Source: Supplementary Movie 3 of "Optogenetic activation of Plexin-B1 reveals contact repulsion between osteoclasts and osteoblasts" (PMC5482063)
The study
The authors culture mouse bone-resorbing cells (osteoclasts) next to bone-forming cells (osteoblasts), film them, and test what signalling through the receptor Plexin-B1 does to osteoblast shape and movement.

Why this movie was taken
It is part of the basic description of the co-culture, with unmodified MC3T3-E1 cells, a mouse osteoblastic line. Mouse bone marrow macrophages were differentiated into osteoclasts in one chamber of a culture insert; MC3T3-E1 cells were seeded in the adjacent chamber and left 5-6 h to attach, then the insert was lifted, opening the gap between them. Osteoclasts are large cells with several nuclei. Single phase-contrast panel, 10x objective, no fluorescent markers: grey levels report cell outline and texture only. The printed clock (h:min:s) runs from 00:00:00 to 03:20:00 over 41 frames, about 5 min apart. The length of the scale bar is not stated for the movie. The small round bright cells are not identified.

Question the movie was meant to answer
How do the shape and movement of osteoblastic cells behave over time in the presence of an osteoclast, including during any contact?

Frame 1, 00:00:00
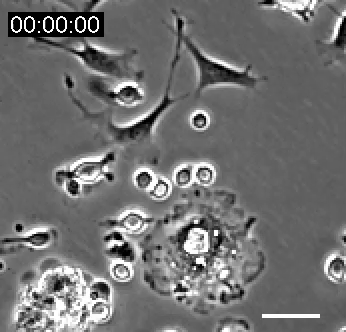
Bone is remodelled by two cell types, seen here without bone: osteoclasts, which arise by fusion of macrophage-lineage precursors and resorb matrix, and osteoblasts, which lay it down. In other work, osteoclasts influence osteoblasts through secreted factors and through surface ligands such as Sema4D, which binds Plexin-B1 on osteoblasts and acts through Rho-family GTPases on actin and contractility. The insert is now lifted, so the MC3T3-E1 cells can crawl into the gap, and the film asks how they change shape and move near an osteoclast.

The broad cell in the lower centre is almost certainly the osteoclast. It is spread thin, with a ruffled, irregular margin around a thick, granular, vacuole-rich centre; its nuclei cannot be counted here. The spindle-shaped and triangular cells above it are probably MC3T3-E1 cells, already attached and polarised. The nearest has a curved body, long thin processes and a faint, flat sheet on its osteoclast-facing side. That sheet could be a lamella at a leading edge, but one frame cannot show direction.

Open substrate and several small round cells, perhaps unfused precursors or loosely attached cells, still separate the two, so no contact is visible yet. The coarse granular mass to the lower left may be another osteoclast or a cell aggregate.

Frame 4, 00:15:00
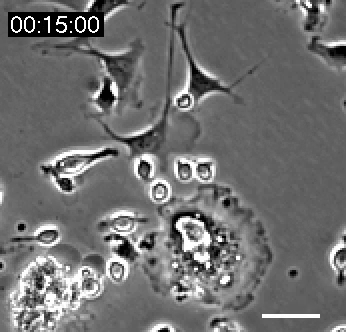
The MC3T3-E1 cell nearest the osteoclast is now moving: its body has shifted slightly toward the osteoclast, and a thin rounded lamella has grown from its flank, starting as a small bulge and enlarging over ten minutes. Such a sheet is probably pushed out by Rac-driven branched actin. Meanwhile its outer side process shortened, while its long process beside the neighbouring cell stayed extended. This supports the earlier idea of a leading edge, although the new lamella points sideways into open substrate as much as toward the osteoclast. Other osteoblastic cells also reshape: one spreads into a broad fan, and the triangular neighbour changes its processes, so general motility explains this as well as attraction does.

The osteoclast stays in place but remodels its margin, advancing on the side away from the small-cell cluster and drawing in along part of the opposite edge. Cell-free substrate and small round cells still separate the pair, with no clear contact.

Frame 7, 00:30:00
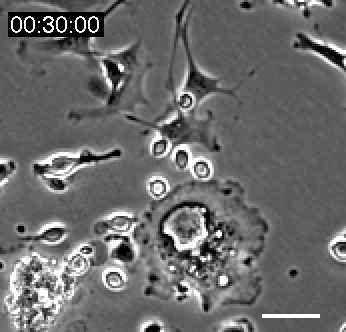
The MC3T3-E1 cell nearest the osteoclast has completed a step of crawling, mostly sideways until it lies opposite the osteoclast's broad side. The flank lamella drew back by 20 min, leaving ruffled remnants, then re-formed with a curled edge and by 30 min spread into a broader, dark-tipped sheet. Its body followed by about half a scale bar while the opposite process shortened, consistent with actomyosin pulling in the rear. The gap to the nearest osteoclast margin still narrowed slightly, because the cell slid round to face the osteoclast, with little direct advance. The upper-left osteoblastic cell also extends a new process, so general motility remains sufficient to explain the movement.

The osteoclast stays put while its margin protrudes and withdraws in different sectors, with a notch now in its lower edge. Its bright central compartment has enlarged steadily, probably through vacuole growth or fusion, though thickening of the cell centre could look similar. A narrow gap, with round cells in it, still precludes visible contact.

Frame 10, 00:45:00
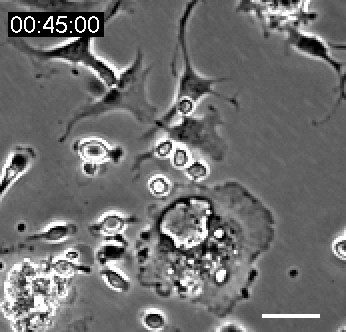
The nearest MC3T3-E1 cell is now edging toward the osteoclast and letting go of its old rear. Its dark-tipped sheet broadened into a flat lamella that now angles more toward the osteoclast, and the body followed slightly, so the gap has narrowed modestly to under half a scale bar. No contact is visible. The long process that ran back beside the triangular neighbour thins and parts from the body, leaving by 00:45 a short stub against that neighbour's own process; rear adhesion has probably given way under tension. The thin process on its far side has shortened too, while a new one emerges from beneath the round cells, probably from this cell, although its base is hidden. Such competing protrusions suggest polarity is still being resolved, and do not show attraction.

The osteoclast remains in place and reorganises its margin: the scalloped side facing open substrate smooths into a broad lamella, the lower notch fills, and the lower flank withdraws, leaving dark knobs, probably retraction remnants. Its bright compartment enlarges further.

Motility is not confined to this pair. Farther away, an elongated, unidentified cell rounds up and retracts its long process, while a small round cell beside the osteoclast elongates into a spindle. Rounding could precede mitosis or reflect lost adhesion; no division is seen.

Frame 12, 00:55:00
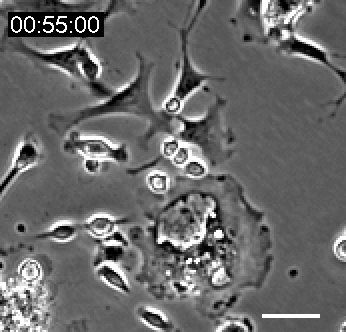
The osteoclast and the nearest MC3T3-E1 cell are now closing their gap from both sides, mainly by protruding rather than moving their bodies. The osteoblastic cell's body barely shifts, while its ragged lamella fans out along the far flank and sends a faint edge almost to the osteoclast. The osteoclast advances its facing margin slightly but pulls in its open-substrate shoulder and pushes out a new lobe lower down, so its approach may be ordinary margin turnover. A narrow strip still seems to separate them; contact is not established, and touching by an edge too thin for phase contrast cannot be excluded.

The osteoblastic cell also lengthens the process under the round cells, pointing it away from its lamella, so polarity remains divided. Behind it, the fan-shaped neighbour extends an arm that appears to meet or overlap it.

The osteoclast's bright compartment jumps in area by about a third, nearly all of it by 00:50, and takes on a longer, oval outline; swelling or merging of vacuoles would fit such a step, though spreading of a thick cell centre could look similar. One round cell below the osteoclast elongates into a spindle, showing that at least some of these unidentified cells are alive and able to spread.

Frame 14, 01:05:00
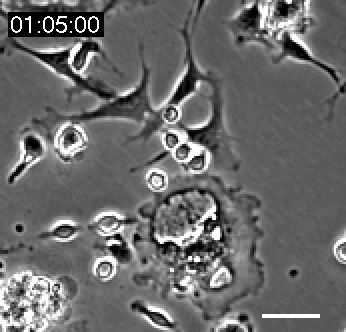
The nearest MC3T3-E1 cell is resolving its scattered protrusions into two opposed ends. Its ragged flank smooths by 01:00 as one arm lengthens away from the osteoclast to meet or overlap the triangular neighbour's side process, while the lamella narrows toward the osteoclast, ending in a dark tip by 01:05. Tension between adhesions at both ends probably pulls the flank in and gives it its smooth, concave border. The process beneath the round cells persists, and the body barely advances, so this is repolarisation more than approach.

A strip of substrate still separates the pair, with no visible contact. The osteoclast retracts its outer margin slightly while pushing ruffled lobes from its upper shoulder and lower end, so its turnover is not directed solely at this cell.

Elsewhere, an angular unidentified cell and a spindle-shaped one round up, the latter within five minutes, probably by releasing adhesions. The granular mass extends a lamella toward the osteoclast, showing that it includes living, motile cells.

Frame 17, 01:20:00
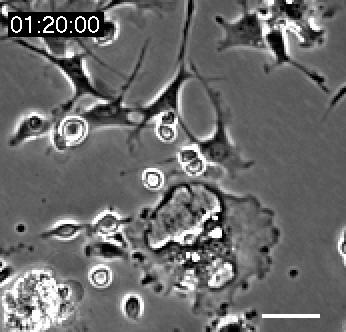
The nearest MC3T3-E1 cell now moves its body toward the osteoclast, where earlier it had mainly reshaped. Its body advances by roughly a quarter of a scale bar while its arms to the triangular neighbour lengthen and thin, enlarging the open loop between them. Forward traction is probably stretching a rear that remains attached to the substrate or neighbour. Its lamella first blunts, then turns sideways along the osteoclast into a pointed tip, and its process beneath the round cells thins.

The osteoclast's facing margin advances too, and by 01:10–01:15 the two thin edges seem to meet or overlap: the first probable contact, though phase contrast cannot prove membrane touching. By 01:20 the osteoclast's thick edge sits farther back, with a faint sheet of uncertain ownership between the cells. The osteoblastic cell shows no collapse. The osteoclast simultaneously spreads toward open substrate and withdraws its lower margin, leaving dark knobs, so the brief approach could still be ordinary margin turnover.

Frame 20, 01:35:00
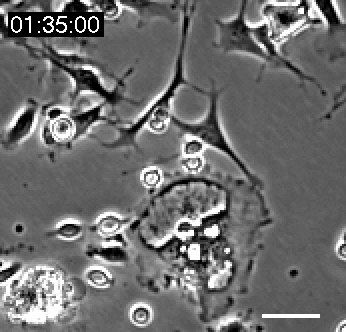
The nearest MC3T3-E1 cell now shifts from approach to partial withdrawal while keeping a foothold at the osteoclast. Its sideways lamella narrows and meets or overlaps the osteoclast's shoulder by 01:25. It then lengthens into a thin, straight process while the body retreats by about a quarter of a scale bar, mostly after 01:25. The rear arm shortens and the loop with the triangular neighbour shrinks, so contraction and neighbour adhesion could be pulling the body back. The taut process suggests an adhered tip, on either the osteoclast or the substrate. Osteoclast-induced RhoA contractility would also fit, but is not shown here.

The osteoclast's thin upper margin spreads beneath this cell, so the earlier sheet of uncertain ownership was probably the osteoclast's. Its open-substrate edge draws in, mainly by 01:35. A dark line continuing from the process along this edge could be osteoblast extension or osteoclast margin. The osteoclast's bright compartment smooths into a dome, losing its fold, perhaps as vacuoles merge.

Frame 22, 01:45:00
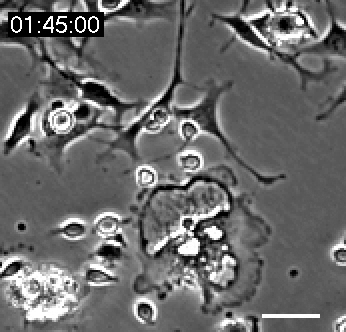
The nearest MC3T3-E1 cell releases its foothold at the osteoclast and continues to withdraw. At 01:40 its forked tip still meets or overlaps the osteoclast's shoulder; by 01:45 clear substrate separates them and the tip points into open space. The body retreats roughly another third of a scale bar, the trailing process bends, and the rear arm broadens into a small two-pointed lamella facing away, so polarity may be reversing. Retreat soon after probable contact resembles contact inhibition of locomotion, and would fit Plexin-B1–RhoA signalling, but neighbour adhesion and loss of grip remain alternatives: the loop with the triangular neighbour shrinks further.

The osteoclast contributes by withdrawing its shoulder, yet it extends a small lobe beneath the departing cell and re-spreads toward open substrate in two scalloped lobes. The line along its edge stayed behind at 01:40, so it was probably osteoclast margin. Its bright compartment is indented again, which weakens my earlier suggestion of vacuole merging.

Farther back, another osteoblastic cell reaches the triangular neighbour, so attachments among osteoblasts are forming as this one breaks.

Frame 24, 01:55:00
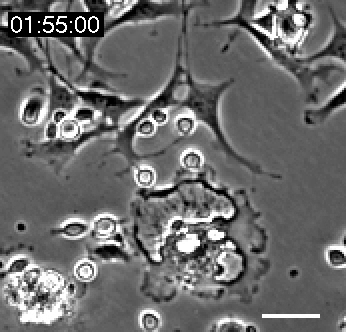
The MC3T3-E1 cell nearest the osteoclast is being drawn into its osteoblastic neighbours. Its body shifts modestly away from the osteoclast and broadens against the triangular cell, so the loop between them closes to a small window. A second strand now runs beside that neighbour's long process, perhaps this cell's arm using it as a guide. The osteoclast-side process thins as its forked tip disappears, but its end barely moves, suggesting it remains anchored while the body pulls away. At 01:50 the osteoclast's shoulder lobe rises toward this process, perhaps via a fine thread, then withdraws by 01:55; renewed contact is unproven.

The process under the round cells now joins the triangular cell's foot, so my assignment of it to the nearest cell is uncertain.

The osteoclast withdraws its lower margin, then re-spreads one lobe. Its lower bright patches become a larger, smooth compartment, consistent with vacuole swelling or fusion. Elsewhere, two spindle-shaped cells round up without dividing. A double-looking small cell beside the triangular neighbour separates into two; these are two cells that came together at about 01:10–01:20 and then overlapped, so this is separation, not division.

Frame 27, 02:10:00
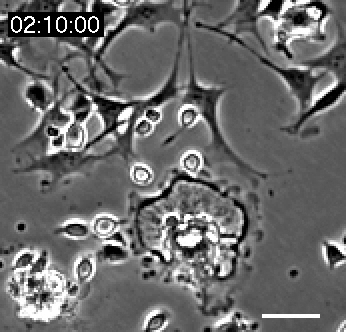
The nearest MC3T3-E1 cell loosens its hold on the triangular neighbour and probes toward the osteoclast again. By 02:10 the lower join beside their window has opened into a strip of substrate, while the parallel upper strands remain, so the association was partly transient. Its long process draws in slightly, but a faint sheet spreads beneath it and approaches or overlaps the osteoclast's thin rim. That renewed probing argues against lasting repulsion; true contact remains unproven.

The process under the round cells frees itself from the triangular cell's foot and shortens to a dark-tipped stub, so it probably arises from the nearest cell or the now-oval round cell above it.

The osteoclast's outer lamella collapses into dark knobs, mostly after 02:05, while a ruffled lobe extends from its lower end. Its notch closes as the upper and lower bright compartments come to abut by 02:05, leaving thin dark seams between them while the lower one narrows. This looks like two compartments pressing together, as swollen vacuoles might before fusing, though phase contrast cannot show whether they are open to each other.

Farther back, an osteoblastic cell steadily reels in a dark-tipped tail, probably released from adhesion, showing that retraction also occurs without osteoclast contact.

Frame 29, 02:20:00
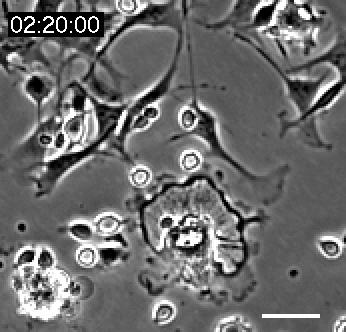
The nearest MC3T3-E1 cell has repolarised toward the osteoclast and is hauling its body forward. By 02:15 its broad rear shoulder collapses, leaving fine strands that look like retraction fibres. By 02:20 the body advances by roughly a third of a scale bar, and its link alongside the triangular neighbour is drawn into a thin thread. Meanwhile its process tip opens into a broad fan, probably Rac-driven protrusion gaining grip as actomyosin pulls in the rear. This return so soon after withdrawal weakens lasting repulsion as an explanation, although the fan faces open substrate as well as the osteoclast.

The osteoclast withdraws its facing shoulder, leaving a dark spike near the fan, so renewed contact is not evident. It spreads its lower flank by 02:15, then partly withdraws it.

The process under the round cells now joins this osteoblastic cell's body, resolving its ownership. The triangular neighbour narrows into a spindle, and a distant osteoblastic cell spreads a new lamella, so reshaping remains widespread.

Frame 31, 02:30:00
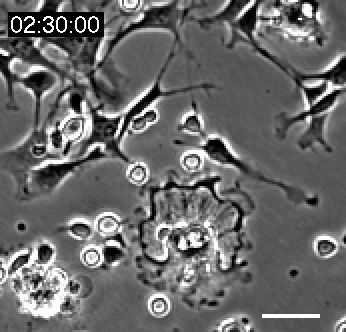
The nearest MC3T3-E1 cell has broken away from its osteoblastic neighbours and is crawling past the osteoclast. Its body advances nearly half a scale bar and compacts into a brighter-edged teardrop, while the long trailing thread, still intact at 02:25, has released by 02:30, leaving faint remnants. Loss of rear adhesion under actomyosin tension probably allowed this. Its front fan reaches farther out but narrows into a dark-tipped process, so the fan was less stable than I implied. That process points past the osteoclast into open substrate, which fits persistent migration alongside it better than simple attraction or repulsion.

The osteoclast draws in and notches its facing edge yet spreads a thin, curved lobe toward the process. A narrow gap seems to remain, so contact is unproven. Its lower lamella withdraws again into dark knobs.

The triangular neighbour thickens its thin side strand into a firm process by 02:30. The small cell left behind becomes pointed, perhaps because it adheres or is pulled by the strand still joining it to the departing cell.

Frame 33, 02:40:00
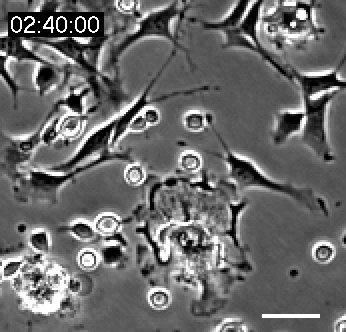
The nearest MC3T3-E1 cell brings its body up behind its front: the body advances a bit over half a scale bar past the osteoclast while the leading tip gains much less. The teardrop spreads into a spindle by 02:35, so its front has probably gripped well enough for contraction to move the body. Its rear thread stretches and persists, ending in a dark knob beside the small cell, which loses its point and rounds up. That point was therefore probably drawn out by strand tension or adhesion, since lost.

The osteoclast pulls in its outer facing side to a concave, dark ridge, but a faint shoulder lobe abuts or overlaps the passing cell's flank by 02:40. Contact is again probable, without osteoblast collapse. The osteoclast also extends its lower lobe, so its turnover continues elsewhere.

The triangular neighbour frees its upper corner and narrows into a spindle, and two distant osteoblastic cells retract processes, showing that detachment does not require a nearby osteoclast.

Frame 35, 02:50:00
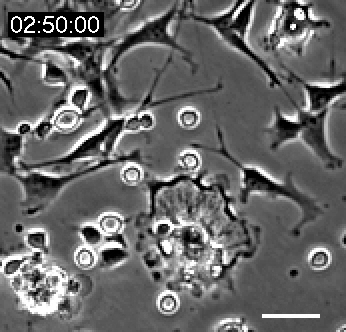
The MC3T3-E1 cell nearest the osteoclast keeps hauling its body forward, but its front has stalled. The body advances about a third of a scale bar, while the leading tip broadens by 02:45 and splits into a spike, a corner and an arm curving toward the osteoclast's side, so the persistent migration I proposed is weakening. Its rear thread lets go of the small round cell by 02:45 and shortens into a fork, as expected when tension exceeds rear adhesion.

The osteoclast fills in its concave facing side and brings a thin rim close to this cell by 02:45, then pulls its upper shoulder back. Clear substrate separates them by 02:50, so the probable contact was brief and again brought no osteoblast collapse. Its lower lobe retracts quickly, leaving a transient dark knob.

The triangular neighbour abruptly draws its upper body down after 02:45, leaving two thin strands. A compact cell farther away sprouts several processes, so repolarisation also occurs without visible osteoclast contact.

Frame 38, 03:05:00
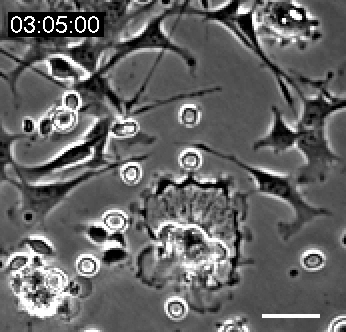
The MC3T3-E1 cell nearest the osteoclast is consolidating more than travelling. Its body creeps forward by less than a quarter of a scale bar, the rear fork loses one branch by 03:00, and the remaining branch becomes a firm, single trailing process. Its osteoclast-facing corner also disappears, leaving a smoother flank, while the curved front arm broadens into a lobe. Persistent rear adhesion and a divided front probably hold the body under tension without clear progress.

The osteoclast's upper shoulder abuts or overlaps this flank around 02:55–03:00, but a narrow strip separates them by 03:05. Contact is again brief and only probable, and smoothing of one flank is not collapse. The osteoclast draws its lateral lobe into a straighter edge, yet spreads two thin lamellae on its lower side, mostly after 03:00.

A process from an osteoblastic cell farther back now reaches the base of the two thin strands, so my assignment of them to the triangular neighbour is uncertain. That neighbour spreads a flat sheet beside the small cells.

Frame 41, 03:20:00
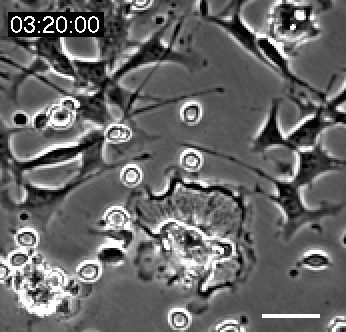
The MC3T3-E1 cell nearest the osteoclast resumes hauling its body forward, joins another osteoblastic group and keeps a brief tie to the osteoclast. Its body advances by about a third of a scale bar while the front barely gains ground, and its rear process lengthens and thins with its tip nearly fixed. Contraction is therefore probably pulling against a persistent rear adhesion. From 03:10 its upper end meets or overlaps a neighbouring cell.

At 03:10–03:15 a thin dark process spans from this cell's flank to the osteoclast's rim, a further probable contact. By 03:20 it is reduced to a short spike with a narrow strip beyond it, as if the tie were stretched and released while the body moved away; an overlap of thin edges could look the same. The osteoclast advances its facing shoulder but notches its opposite upper edge and retracts its lower lamella, mostly by 03:15.

In that group, a broad sheet resolves by 03:10 into two bodies with a bright boundary, probably overlapping cells pulling apart, since no mitotic rounding is seen.

Overall, the first probable engagement lasted about half an hour and later ones about ten minutes or less. None rounded up or collapsed the whole osteoblastic cell. One withdrawal followed contact, but widespread retraction elsewhere means this movie alone cannot establish osteoclast-driven repulsion or Plexin-B1 signalling.

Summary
Osteoblastic cells crawl by pushing out lamellae, gripping the substrate and pulling in the rear, probably through Rac-driven actin and actomyosin contraction. The nearest MC3T3-E1 cell did this in steps, working round the osteoclast's periphery. It shifted sideways until it faced the osteoclast (to 00:30), let go of its long rear process (by 00:45), extended a lamella toward the osteoclast (00:45–00:55), then advanced to a probable first contact (01:10–01:15). Its lamella narrowed to a thin foothold at the osteoclast's shoulder while its body retreated (01:25–01:40), and it released this by 01:45. After associating with osteoblastic neighbours, it repolarised (02:20), broke away (02:30) and passed the osteoclast, with further probable contacts at about 02:40 and 02:55–03:00 and a thin tie at 03:10–03:15. By 03:20 it had joined another osteoblastic group, its long rear process still extended.

The osteoclast stayed in place but repeatedly spread and withdrew different parts of its margin, so both cells changed the gap between them. Other osteoblastic cells moved into the gap, made and broke associations and retracted processes, even far from the osteoclast.

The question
The movie answers this partly. It clearly shows a motile osteoblastic cell changing between broad, forked, teardrop and spindle shapes beside an osteoclast (00:55, 01:45, 02:30, 03:20). The first probable engagement lasted about half an hour, with a doubtful gap at 01:20; later ones lasted about ten minutes or less. None collapsed the whole cell, but during the first the contacting lamella shrank to a thin process and the body withdrew (01:25–01:45). In other cells, collapse of the touching protrusion followed by a change of direction is what defines contact inhibition of locomotion (PMC2927909), so this sequence, and the cell's final place beyond the osteoclast's flank, are compatible with contact repulsion. However, it probes back toward the osteoclast at 02:10–02:20, touches it again probably several times, and distant cells also retract. Phase contrast cannot confirm membrane touching, and one encounter without an osteoclast-free control cannot establish causation or a role for Plexin-B1.

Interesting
First, the osteoclast's small bright centre at 00:00 grows roughly sixfold in area by 01:35, with a marked step at 00:45–00:50. It then abuts a second, lower compartment across thin dark seams (02:05–02:20), and by 02:25 the two form one band with a sharp, scalloped boundary and streaked interior. It could be swollen, merging vacuoles, a thickened cell body or reorganised cytoskeleton. I am confident of the change but not its nature; live actin and membrane labels with fluid-phase dextran would distinguish these.

Second, osteoblastic cells fill in on both sides while few bodies settle against the osteoclast (02:30, 03:20). This could reflect local avoidance or simply insert geometry. My confidence is low; compare tracks around osteoclasts, inert obstacles and empty substrate, then block Sema4D or remove Plexin-B1.

Third, some small unidentified cells switch between round and spindle forms, sometimes within five minutes (01:05, 01:55). They may be unfused precursors with changing adhesion. The switching is fairly certain, their identity is not; lineage labelling, macrophage-marker staining and integrin blockade would test this.

